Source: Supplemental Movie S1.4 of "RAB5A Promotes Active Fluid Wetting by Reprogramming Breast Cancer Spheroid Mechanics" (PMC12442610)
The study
The authors place spheroids of MCF10.DCIS.com human breast carcinoma cells on matrix-coated surfaces and film how the 3D aggregates interact with the surface. They compare empty-vector control cells (EV) with cells made to express the endosomal protein RAB5A by doxycycline, and test what RAB5A does to adhesion and mechanics.

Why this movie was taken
It gives a side view to complement views from below. Two 3D reconstructions from denoised confocal z-stacks are shown side by side: EV left, RAB5A right, each on fibronectin-coated glass. Magenta is nuclei, cyan is actin (the dye is not stated for this movie; the main text describes side views of nuclei and membrane, but the movie label and legend say actin). The printed clock runs from 0 to 420 min over 15 frames, about 30 min apart if evenly spaced. The box axes are marked in µm. A cyan band at the left end of both boxes is not explained in the paper.

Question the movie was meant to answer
How does the side profile of a spheroid on fibronectin change over time, if at all, and does it differ between EV and RAB5A?

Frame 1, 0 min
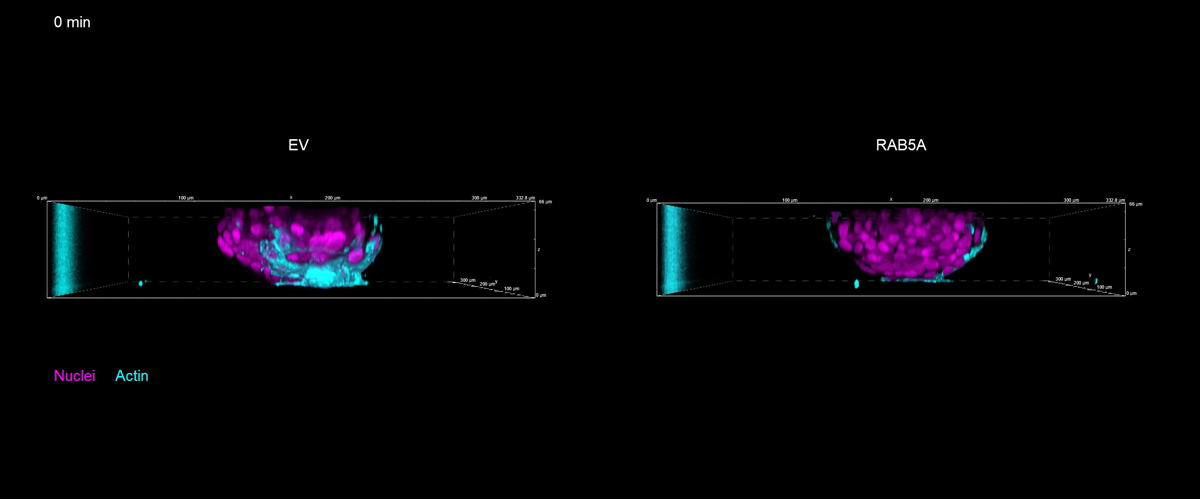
Each spheroid is a cohesive ball of breast carcinoma cells, held together by cell-cell junctions and cortical actomyosin, that has been set down on fibronectin. Integrins in the bottom cells can bind the matrix and couple it to actin, and protrusions can then widen the contact. In other aggregates, the profile reflects a contest between this adhesion and the cohesion and surface tension that keep the tissue round, much like a droplet wetting a surface. RAB5A drives early endosome formation and so could alter the trafficking of integrins, junction proteins and signalling receptors. The movie asks whether that shifts the balance.

At clock 0 both spheroids are already touching the glass but have barely spread: their sides curve inward to a base narrower than the body. The EV cells form a flat, actin-rich foot with sharp edges, suggesting adhesion began before filming. The RAB5A spheroid rests on a thinner, somewhat narrower actin layer beneath densely packed nuclei. Actin signal is patchy, strong in some EV cells and nearly absent from neighbours, possibly from uneven labelling, so its brightness cannot yet be read as a RAB5A effect. The imaged depth cuts off both tops, leaving total height unknown.

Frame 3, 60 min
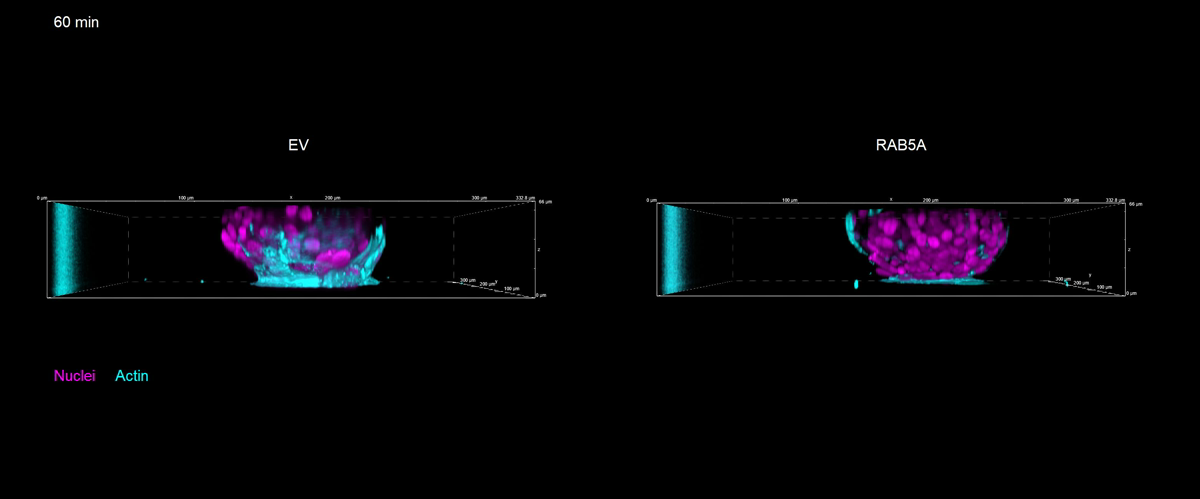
Both spheroids are now spreading on fibronectin: the actin-rich foot widens by roughly 40% under EV and 50% under RAB5A, mostly in the second half hour. Bottom cells are probably extending actin-driven protrusions and stabilising them through integrin adhesions. The width of each body hardly changes, so spreading so far is local to the base, as in early wetting, when cohesion still holds the upper tissue together. In EV, actin-rich cells run from the flank into the foot, perhaps transmitting traction upward. RAB5A's foot stays thinner but keeps pace, so these two examples show no clear block to spreading.

The RAB5A body also shifts sideways by about 15 µm, relative to a speck that stays put on the glass, so stage drift is unlikely. Most of the shift comes early, before the foot expands most. Bright actin fades on the leading flank and strengthens on the trailing one because the aggregate is turning: in the companion bottom view of the same spheroid its nuclei swing together about the vertical axis, by nearly 20° and then about 6°. It pivots as a coherent body while its base is narrow, and slows as the foot grows, probably because adhesion begins to anchor it. EV turns too, by roughly 10° early on.

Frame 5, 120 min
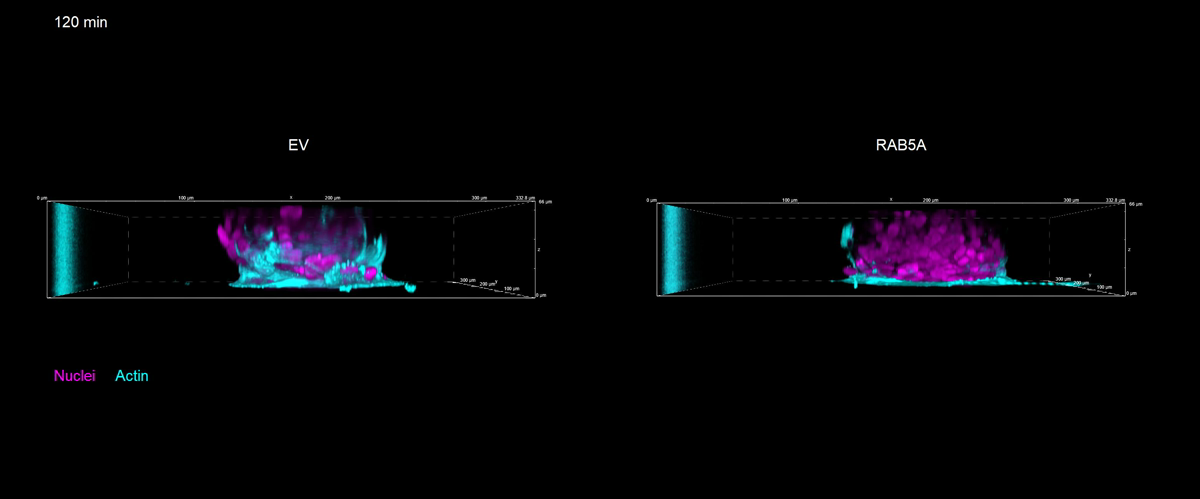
Both spheroids keep wetting the fibronectin, and RAB5A spreads faster. Allowing for depth in the view, its actin-rich foot grows from about 80 to 100 and then 140 µm, most in the second half hour, while EV's goes from about 100 to 140 µm. RAB5A has thus caught up from a narrower start.

The RAB5A cells above the foot are now involved too: nuclei fill out toward the glass, the undercut flanks become nearly vertical, and the upper body tapers. Bottom cells probably pull junction-linked neighbours down and outward, so adhesion is beginning to overcome aggregate cohesion. EV keeps an overhanging flank, although some nuclei on its other side now sit close to the foot. Whether RAB5A acts through stronger adhesion, faster protrusion or lower tissue tension cannot be told from shape alone, in one spheroid each.

The thin, beaded line reaching beyond the RAB5A foot is not its spreading front. In the companion bottom view it is a single tether to a small actin-rich body that crawls away at over 1 µm/min. No nucleus shows in that body, so it may be a cell fragment trailing a stretched membrane strand.

The RAB5A body has stopped its earlier sideways shift, perhaps because the wider foot anchors it. Its upper signal also dims, so the apparent taper may be partly optical.

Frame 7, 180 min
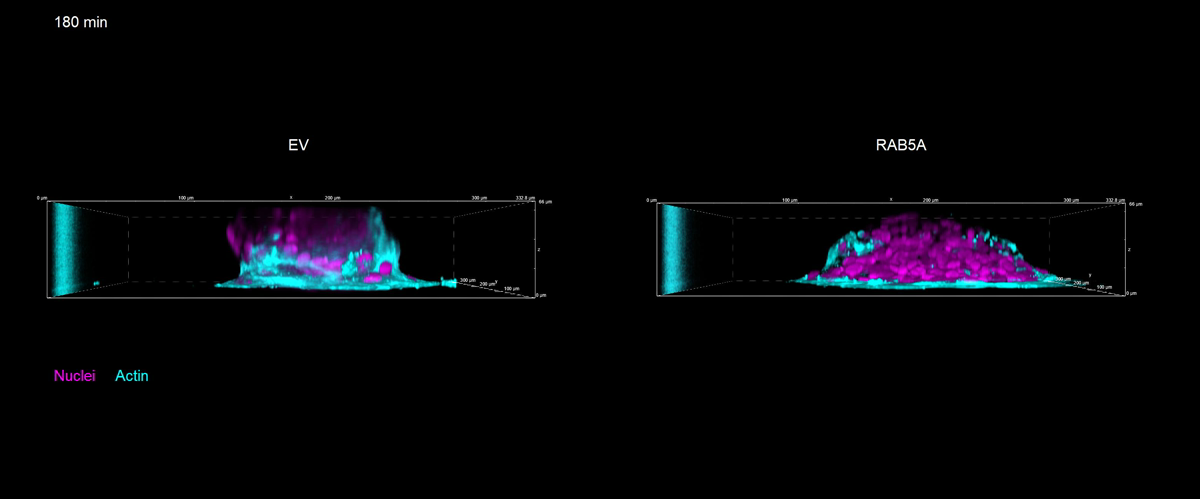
Under RAB5A, wetting now reshapes the whole aggregate: the near-vertical body slumps into a dome while its actin-rich foot grows from about 140 to 180 and then 225 µm. Nuclei spread out along the glass almost to the foot's edge, and the shoulders drop, mostly in the second half hour. Actin now outlines those sloping shoulders, so the flattening is real and not just the dimming suspected earlier. Cells probably slide past neighbours and are drawn outward while staying joined, as in a tissue whose cohesion or surface tension no longer balances adhesion.

EV spreads too, but differently: its foot widens from about 140 to 160 and then 175–190 µm as a thin, flared skirt, while the body above keeps its width and still reaches the imaging ceiling. Bottom cells thus crawl outward without clearly remodelling the upper tissue yet. A loose actin-rich particle beside the skirt makes it look slightly wider than it is.

The small body tethered to the RAB5A spheroid has moved out of view by 150 min, leaving only a last beaded stretch of its strand at the imaging limit; by 180 min the strand has gone too. The main front, in contrast, advances as a continuous rim.

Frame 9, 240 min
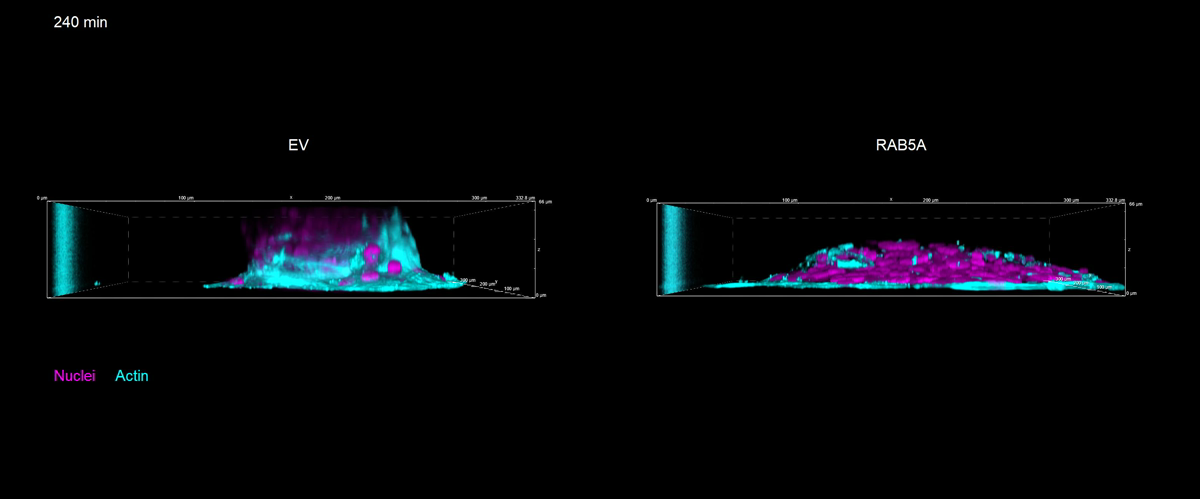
Under RAB5A, the aggregate goes on collapsing from a dome into a low mound, which argues for tissue-wide rearrangement and not just protrusion at the rim. Its height falls from nearly 60 µm to about 45 and then 35 µm, faster in the first half hour, while nuclei spread sideways, so cells are probably being redistributed outward, not lost. The basal actin layer widens from about 225 to 255, then at least 275 µm: the tissue now meets the imaging limit on one side and at the face nearest the viewer. On the other side, a thin nucleus-free actin process extends well ahead. In the companion bottom view it is the branched protrusion of a single nucleated rim cell, probably a leader, not a broad lamellipodial sheet. The tissue stays continuous behind it, suggesting that junctions can yield or exchange neighbours without breaking.

The EV foot keeps creeping outward, from about 185 to 195 and then 215 µm, and the body still touches the imaging ceiling. Its overhang recedes while the opposite actin-rich flank slopes outward, and some nuclei enter the skirt. Traction is therefore beginning to reshape EV's upper tissue too, but far more slowly.

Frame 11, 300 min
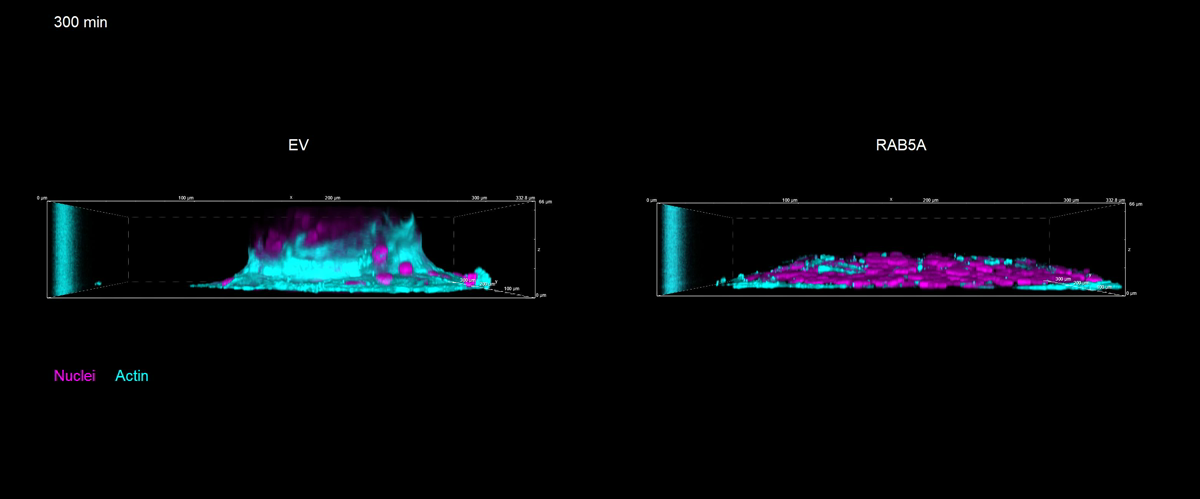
Under RAB5A, the rim and the tissue behind it advance together. In the companion bottom view, which separates depth, the actin-rich edge still in view moves out by some 13 µm each half hour and the outermost nuclei follow about 20 µm behind, so the front as a whole does not retreat. What pushes on by about 10 µm and then disappears in the second half hour is the long protrusion of the single leading cell, which probably retracted or swung out through the near face; that cell itself keeps moving outward. The small bright pieces left in front are loose specks just outside the rim. The mound sinks from about 35 to 26 µm without visibly breaking up, so cells are still redistributing sideways. Gaps in its basal actin arise where the actin-rich rim has passed out through the near face, exposing the less actin-bright interior; they are not holes in the tissue.

EV spreads steadily, its foot widening from about 215 to 235 µm. The actin-rich flank becomes concave, its nuclei drift outward, and the opposite shoulder slopes inward, so traction is reshaping more of the body. The centre stays tall, consistent with cohesion still resisting. A bulky actin-rich lump with a small bright nucleus sits at EV's rim. A similar lump lay free in front of the spheroid half an hour earlier, so it is probably a loose, rounded or dying cell that settled there, not a leader.

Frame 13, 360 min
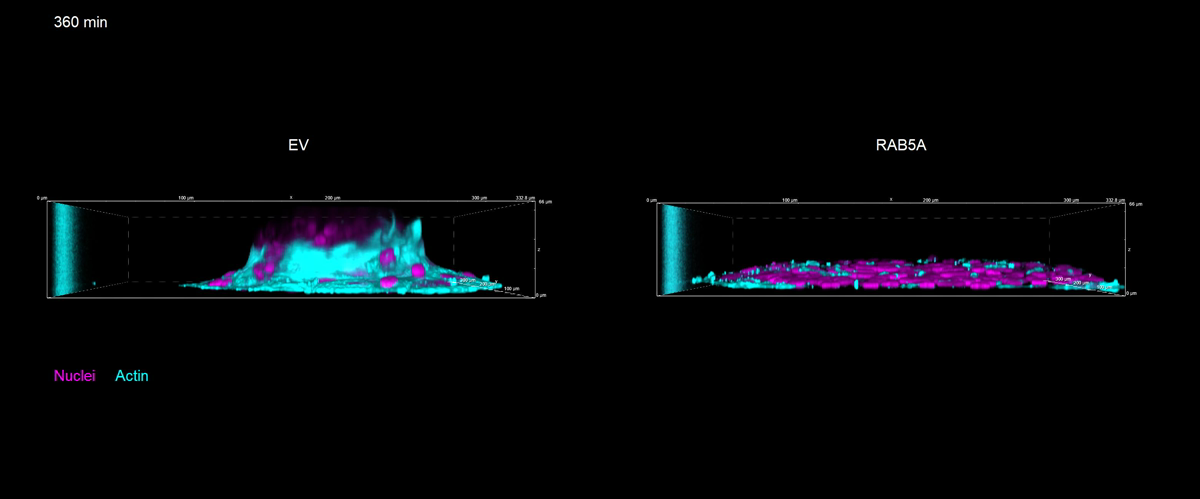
The RAB5A tissue is settling into a broad, low slab, its crest sinking from about 26 to 19 µm. The fall is slower than before, perhaps because less tissue remains above to redistribute. The crest levels as nuclei move outward and fill the sloping rim, so cells are probably still sliding past one another while staying joined. The actin-rich edge advances about 20 µm, and the outermost nuclei move out by the same amount some 20 µm behind it, so protruding edge cells and the tissue following them keep step. The opposite and nearest edges remain cut off, hiding the full spread.

EV keeps wetting slowly: its foot widens by about 10–15 µm to roughly 250 µm and now meets the imaging limit on one side and at the near face, so its true spread is also becoming hidden. Its body still reaches the ceiling. Flank nuclei drift outward by several micrometres but barely descend, and more nuclei become visible on the opposite slope, suggesting traction stretches the sides while cohesion holds the centre. The bulky lump at the rim had largely lost its height within the first half hour; the loose cell may have flattened, broken up or left.

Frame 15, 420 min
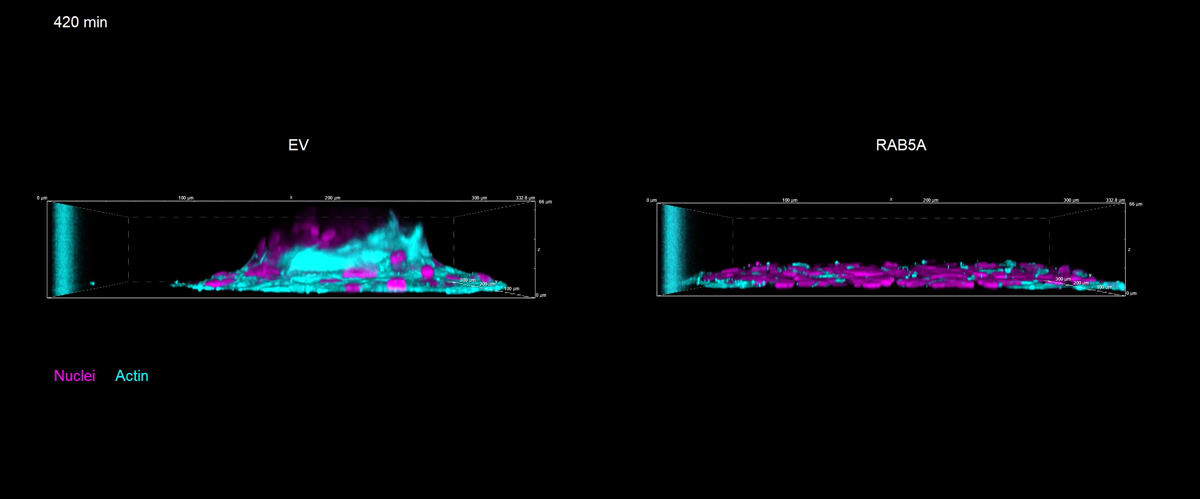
Under RAB5A, the tissue has nearly finished flattening but is still spreading outward. Its crest falls by only a micrometre or two, to about 18 µm, yet the outermost nuclei advance another 15 µm or so behind the actin-rich edge, filling and levelling the rim. With no tall reserve left, edge cells probably crawl on while neighbours rearrange within a thin slab. The side view stacks near and far nuclei, so it exaggerates the layers; overlapping nuclei in the companion bottom view suggest that some places are still more than one cell deep. Its edges now meet imaging limits or the unexplained actin-channel band, so the final spread is a minimum.

EV continues slowly, but its foot, at least 250 µm wide, is now cut off on one side and in front; its visible edge moves out by several micrometres. Flank nuclei drift outward 5–7 µm, more flattened nuclei show near the base, and the actin-rich shoulder drops a few micrometres, so traction is drawing tissue down at the sides. The centre still reaches the ceiling, dimly.

Over 7 hours both aggregates wet fibronectin, but only RAB5A collapses into a slab. That fits a shift from cohesion toward adhesion or tissue fluidity, though one spheroid each cannot separate these. Both bodies began about 130 µm wide, so width does not explain the contrast; their full heights were never seen.

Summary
Each carcinoma spheroid behaves like a living droplet. Cells gripping fibronectin, presumably through integrins and actin protrusions, pull the tissue outward, while junctions and cortical tension keep it round. At 0 min both aggregates sit on narrow bases with undercut flanks. By 60 min both feet widen while the bodies hardly change, so early spreading is local to the base. From 120 min RAB5A diverges: its foot, narrower at first, has caught up with EV's at about 140 µm and its flanks become vertical. The body then slumps into a dome by 180 min and a mound about 35 µm high by 240 min. Nuclei move outward as the crest drops, so tissue is probably redistributed by neighbour rearrangement without visible breakup. By 360–420 min it is a slab somewhat under 20 µm thick, its rim and the nuclei behind it still advancing together. EV's foot widens steadily from about 70 µm at 0 min and 100 µm at 60 min to at least 250 µm at 420 min. Its flanks slope and become concave, but a tall core remains, suggesting that cohesion still resists traction there.

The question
The side profile changes in both conditions, and differs strongly. EV goes from an undercut ball to a tall mound with a flared skirt. RAB5A goes from an undercut ball to a low, broad slab. The frames at 0 and 120 min show similar starts and early divergence; 240, 300 and 420 min show the contrast. The movie answers this clearly for these two spheroids, but only partly for RAB5A in general, with one example each; the companion brightfield movie shows the same contrast from below. Both bodies start about 130 µm wide, but their tops are cut off, so full starting sizes are unknown. EV's top and, late on, the edges of both tissues are cut off, so final spread is a minimum. Shape cannot separate stronger adhesion from lower cohesion or greater fluidity. In spheroids of the same cell line, loss of another protein, IRSp53, speeds wetting by lowering tissue viscosity and contractility without raising traction (PMC11908352), so faster spreading need not mean stronger pulling.

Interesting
1. RAB5A's foot spreads before its body collapses, mainly between 120 and 240 min. A critical basal traction, or gradual junction loosening, might trigger the collapse. The order is clear here; the cause is a guess. Traction microscopy with junction imaging, and myosin inhibition before or after 120 min, could test it.

2. RAB5A nuclei look roundish at 0 min but flat and horizontally elongated by 300–420 min. Spreading may compress or stretch them, perhaps altering YAP signalling. I am moderately sure of the flattening, since axial blur would normally lengthen nuclei vertically. Nuclear segmentation and YAP staining could test this.

3. RAB5A tissue is still slightly thicker than one cell in places when filming ends, while its rim keeps advancing. Residual cohesion may preserve layers, or thinning may simply be unfinished. I am fairly sure of some overlap, but not of the number of layers, because the side view stacks near and far nuclei. Longer, wider imaging with optical sections, and E-cadherin blockade, could distinguish these.

